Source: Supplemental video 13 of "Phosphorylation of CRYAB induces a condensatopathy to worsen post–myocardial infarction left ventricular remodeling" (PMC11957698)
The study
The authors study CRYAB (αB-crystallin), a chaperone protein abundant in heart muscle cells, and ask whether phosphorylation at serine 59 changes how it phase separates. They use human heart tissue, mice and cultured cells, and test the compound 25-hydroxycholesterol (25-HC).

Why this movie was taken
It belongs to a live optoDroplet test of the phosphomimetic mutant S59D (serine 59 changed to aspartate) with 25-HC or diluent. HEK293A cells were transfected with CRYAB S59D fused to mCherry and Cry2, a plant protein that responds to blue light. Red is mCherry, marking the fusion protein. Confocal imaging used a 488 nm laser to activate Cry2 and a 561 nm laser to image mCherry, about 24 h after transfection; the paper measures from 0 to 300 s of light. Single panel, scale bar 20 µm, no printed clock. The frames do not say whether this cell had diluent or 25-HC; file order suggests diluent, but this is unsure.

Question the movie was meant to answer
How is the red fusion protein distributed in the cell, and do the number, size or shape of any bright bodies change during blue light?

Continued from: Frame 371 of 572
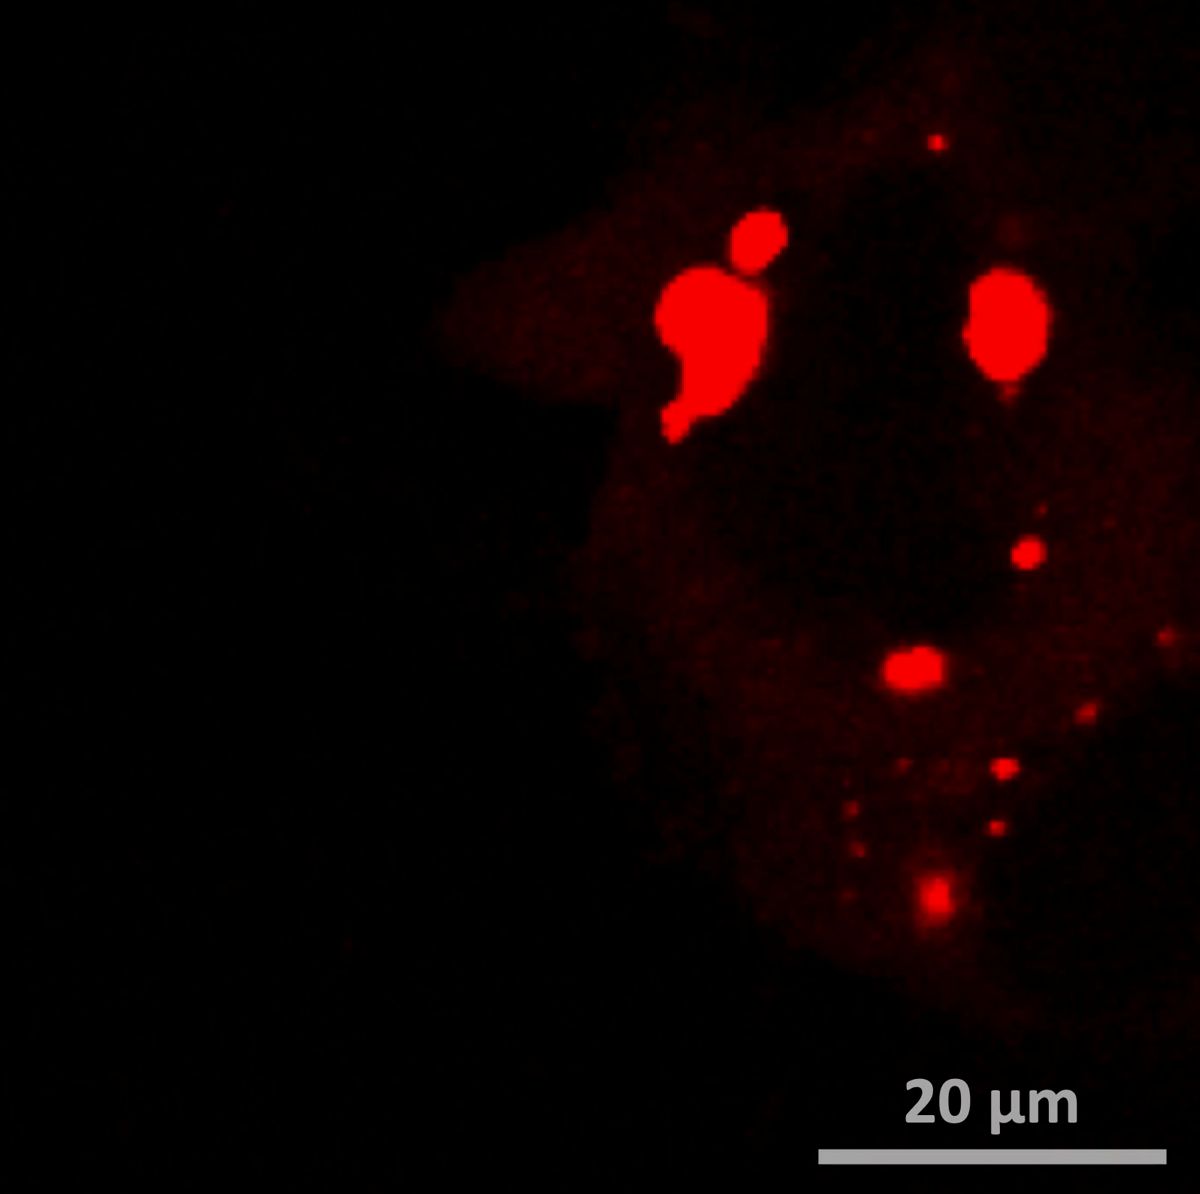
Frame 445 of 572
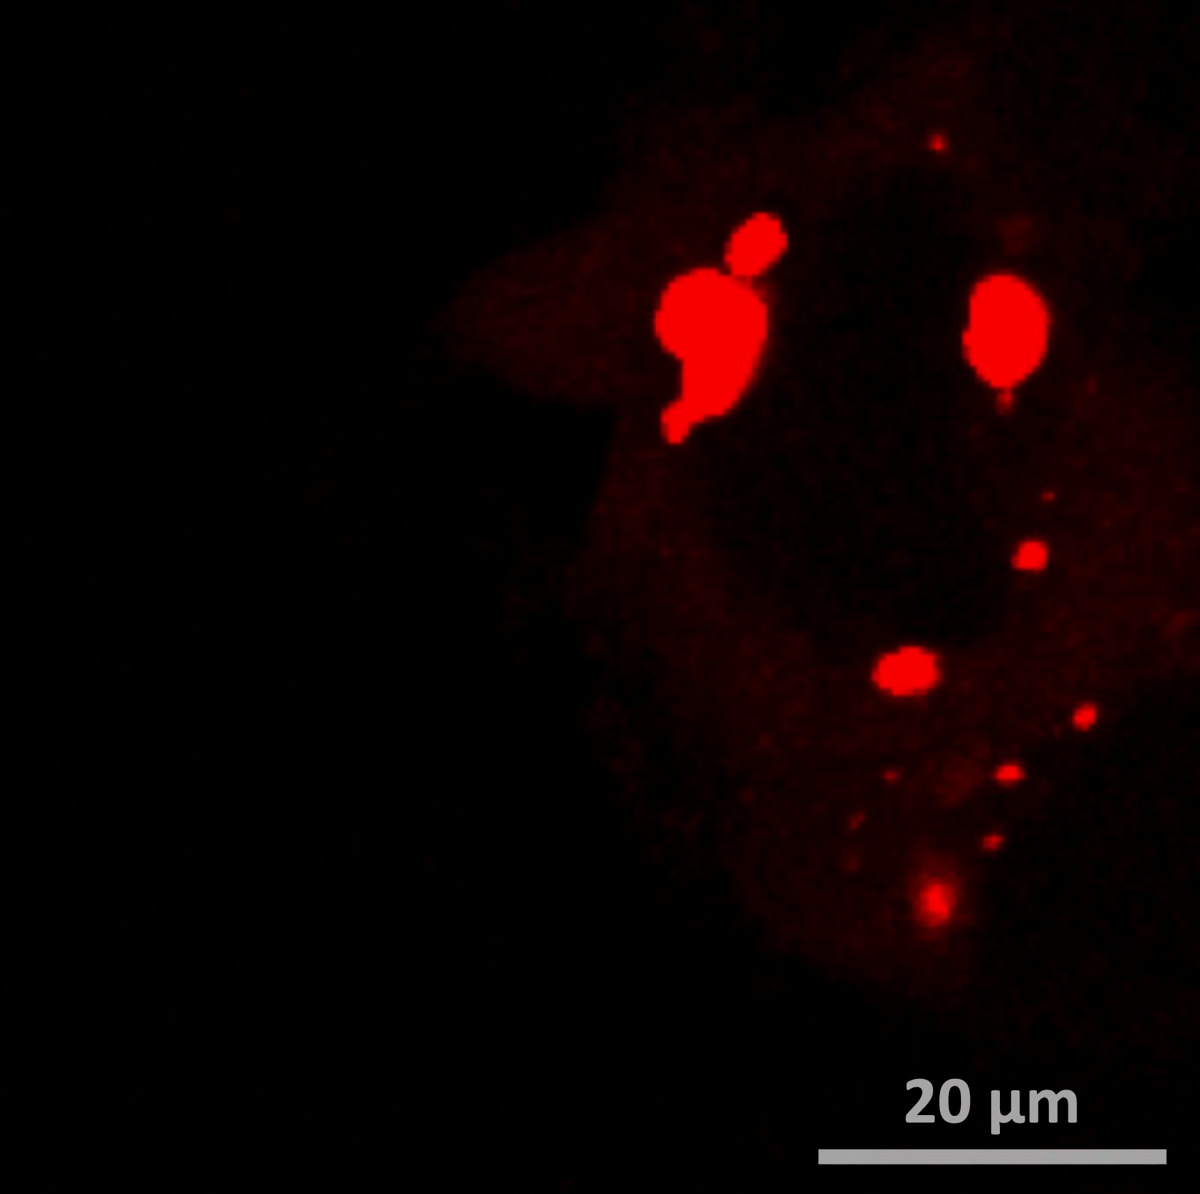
The S59D assemblies still move without coalescing, and the clearest change is the return of a body that had nearly vanished. Beside the lower dark area, the spot that faded at the start of the recording brightens sharply within the first half of the interval, becomes compact and stays so. Because it reappears where it was lost, refocusing is the likelier cause, although renewed uptake of protein under blue light would look the same in one plane. The punctum at the right edge does the opposite, fading to a diffuse patch late in the interval, so the change is not a cell-wide condensation response.

The largest body keeps its lobes and tail while its smaller neighbour settles close against it again, with a dimmer seam still visible. The other large body beside the nucleus carries a tiny satellite at its lower end that flickers in brightness but is neither absorbed nor clearly released. Both contacts fit a gel-like interior or a merger-resistant surface, although the satellite may only overlap the large body optically.

The punctum near the nuclear edge drifts from about 2.6 to 3.6 µm from its larger partner. The body below the nucleus slides about 0.5 µm sideways, and several lower puncta shift by up to about 0.9 µm in differing directions, suggesting local cytoplasmic motion plus diffusion.

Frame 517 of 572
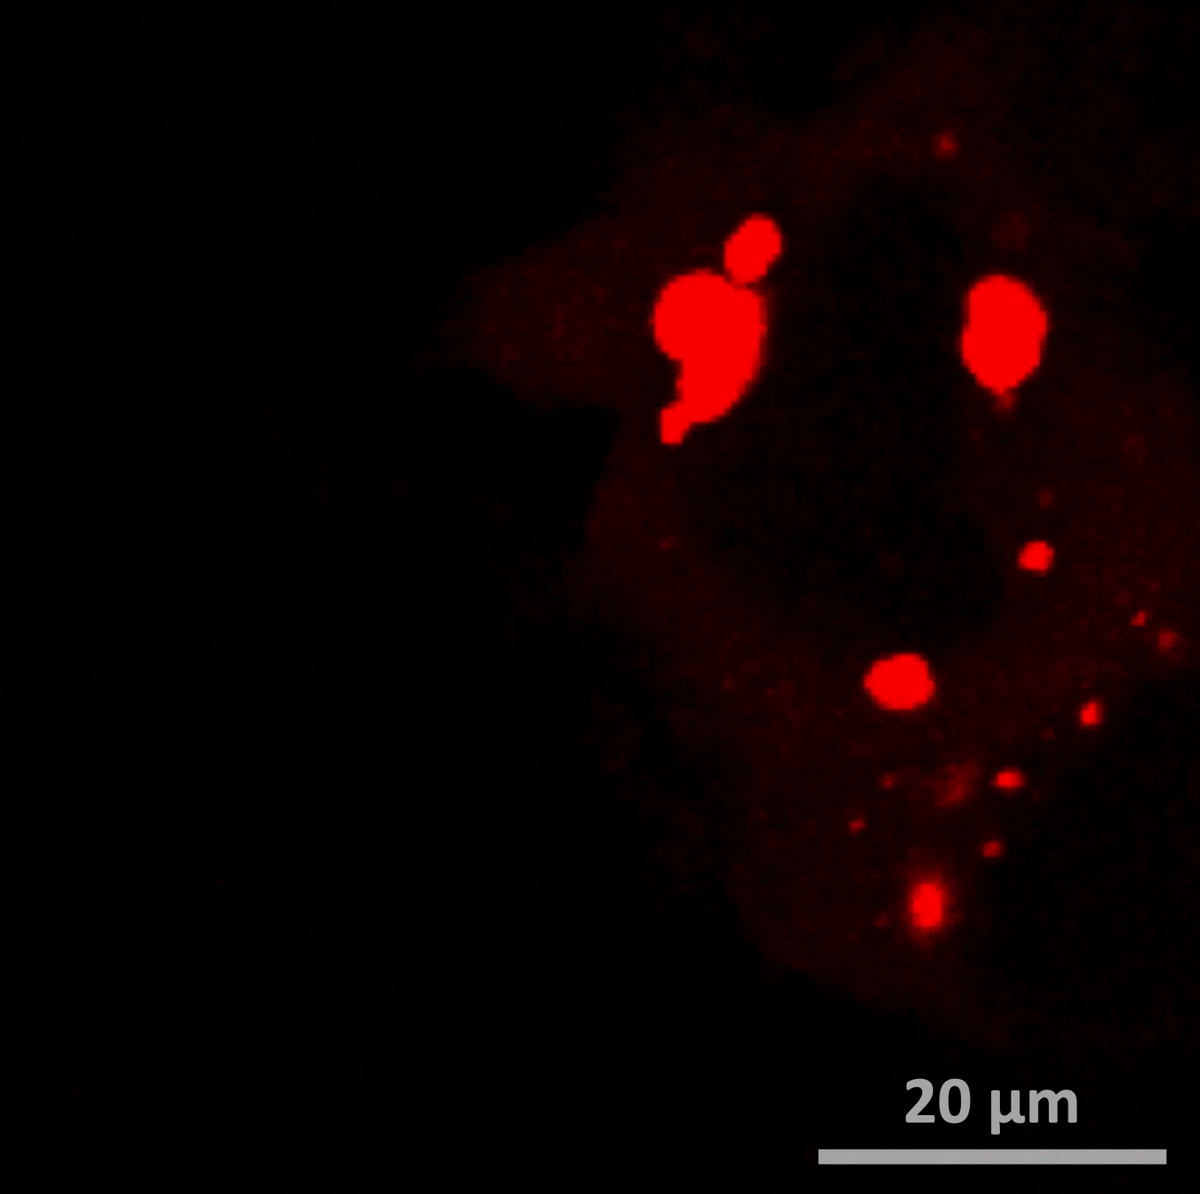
The largest S59D body and its neighbour make their closest contact and still do not round into one. For part of the interval, around frames 486–501, the seam between them fills with signal almost as bright as the bodies, like a short neck; by its end a dimmer line has returned. The neighbour's long axis also turns by roughly 10° against the larger body, and the lobes and tail persist. A freely flowing liquid joined by a neck should widen it, so this looks like touching and parting of stiff or merger-resistant bodies. The seam is barely wider than the resolution, so blur could mimic the neck.

The body below the nucleus drifts about 0.7 µm and becomes rounder late in the interval, thickening from about 2.8 to 3.3 µm while its length holds near 3.9 µm. Liquid relaxation should shorten the long axis as the short one grows, so tilting or a focal shift fits better, though slow uptake of protein is possible.

The lowest body brightens again, and a diffuse haze builds in the cytoplasm near it without condensing into a spot. At the right edge a punctum returns near where one had faded, and a second appears nearby. The small punctum by the nuclear edge vanishes, returns about 3.4 µm from its partner and dims again, strengthening the focal-movement reading. Light-driven nucleation could explain the second edge punctum, but not as a cell-wide response.

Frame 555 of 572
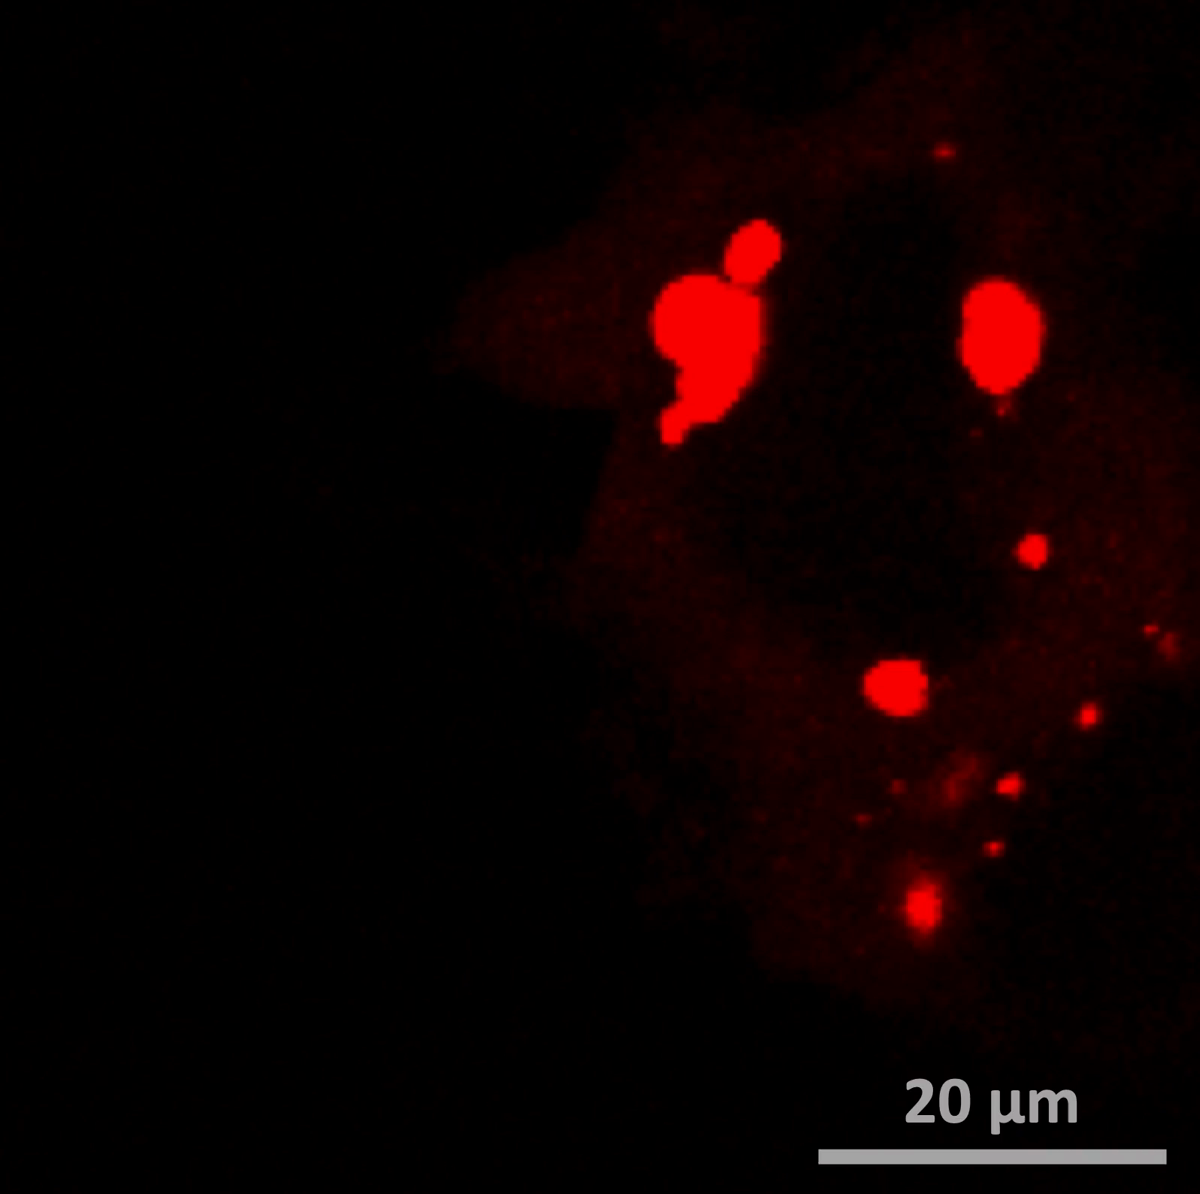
The S59D assemblies end much as they began, crowded and drifting but not coalescing. The largest body keeps its lobes, tail and close contact with its neighbour, with a slightly dimmer seam between them, so a gel-like interior or merger-resistant surface remains the best reading.

The body below the nucleus keeps its newly rounded outline, about 3.8 by 3.4 µm. Any further shortening, from about 3.95 µm, is smaller than the detail the image resolves. It therefore gives no firm evidence of viscoelastic relaxation; tilting or focal drift still explains the rounding.

The two puncta at the right edge close from about 2 to 0.9 µm, overlap briefly into one elongated spot, then show as two again about 1.3 µm apart. This close approach did not end in fusion, although they may have crossed at different depths. The faint punctum by the nuclear edge fades from view without reaching its partner, through focal movement or dispersal. The satellite below the other large body now shows a faint gap, arguing against absorption. Continued blue light has still produced no clear rise in body number.

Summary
CRYAB S59D can move between a dilute pool and dense assemblies. Cry2 self-association under blue light should push it toward the dense state. This cell was already demixed at frame 1, with a faint cytoplasmic pool, a largely empty probable nucleus, several large saturated bodies beside it and smaller puncta. Through frame 555 the bodies moved, touched and parted but did not lastingly fuse. The largest stayed about 6 by 10 µm, lobed and tailed. Its neighbour loosened contact by frame 143, lay against it by 445, was briefly joined by a bright neck-like bridge around 486–501, then showed a seam again, while turning by roughly 20–25° overall. The body below the nucleus became thinner early and rounder late, probably through tilt or focal shift. Puncta came and went without a general rise. The upper bodies and left tip of the cell moved about 1–1.5 µm together, probably stage or whole-cell drift. The lower margin and most lower bodies moved about 2–3.5 µm, so the lower cell also changed shape. The file holds only 73 distinct images; if they span the stated 300 s, each lasts about 4 s, but no clock confirms this.

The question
The fusion protein is split between faint cytoplasm and bright bodies, many of them near the probable nucleus. The number of distinct bodies stays flat at about 17–19. In Video 2 of the same paper, probably the FUS-N positive control, the same count rises from none to about 70; in Video 1, probably Cry2 alone, the protein stays diffuse. The largest body's area holds near 39 µm² and the other large one's near 25–26 µm², so neither grows; the clearest shape change is in the body below the nucleus. The movie answers the descriptive question largely, as frames 1, 143, 295, 445, 493 and 555 show. It answers the mechanistic question only partly: persistent lobes and contacts that part favour gel-like or solid material, but saturation and one optical plane limit that reading. One cell of uncertain treatment cannot show what S59D or 25-HC does.

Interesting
1. The largest body resembles arrested coalescence: lobes, a knob-like tail and a neighbour that bridges and unbridges without rounding up. In simulations, droplets whose internal bonds strengthen faster than they fuse become trapped in non-spherical or partly fused states (PMC8924231). A surface layer could also keep bodies apart. I am moderately confident of slow remodelling, not of its cause. Unsaturated z-stacks and FRAP of half a body would test it.

2. The dilute cytoplasm dims by only about 3% after the first image, with no growth of the large bodies. Bleaching, a focal change or recruitment into bodies whose saturation hides the gain could each explain so little. The fading and full return of the body beside the lower dark area shows how strongly focus can mimic dissolution or condensation. Measuring both pools in 3D, with light-insensitive mCherry–CRYAB as a bleaching control, would separate these.

3. The largest bodies lie beside the probable nucleus, which excludes most of the fusion protein, whereas the probable Cry2-alone control fills its nucleus. CRYAB therefore probably sets the exclusion. Purified S59D oligomers are smaller than wild type but still about 434 kDa (preprint, PMC12204343), perhaps too large to enter freely. A small nuclear-speckle fraction, dependent on Ser59 and Ser45 phosphorylation, is known (PMC3762725); it is not evident here. An aggresome-like site is a guess. Test with a DNA dye, vimentin, γ-tubulin and ubiquitin staining, and microtubule depolymerisation.

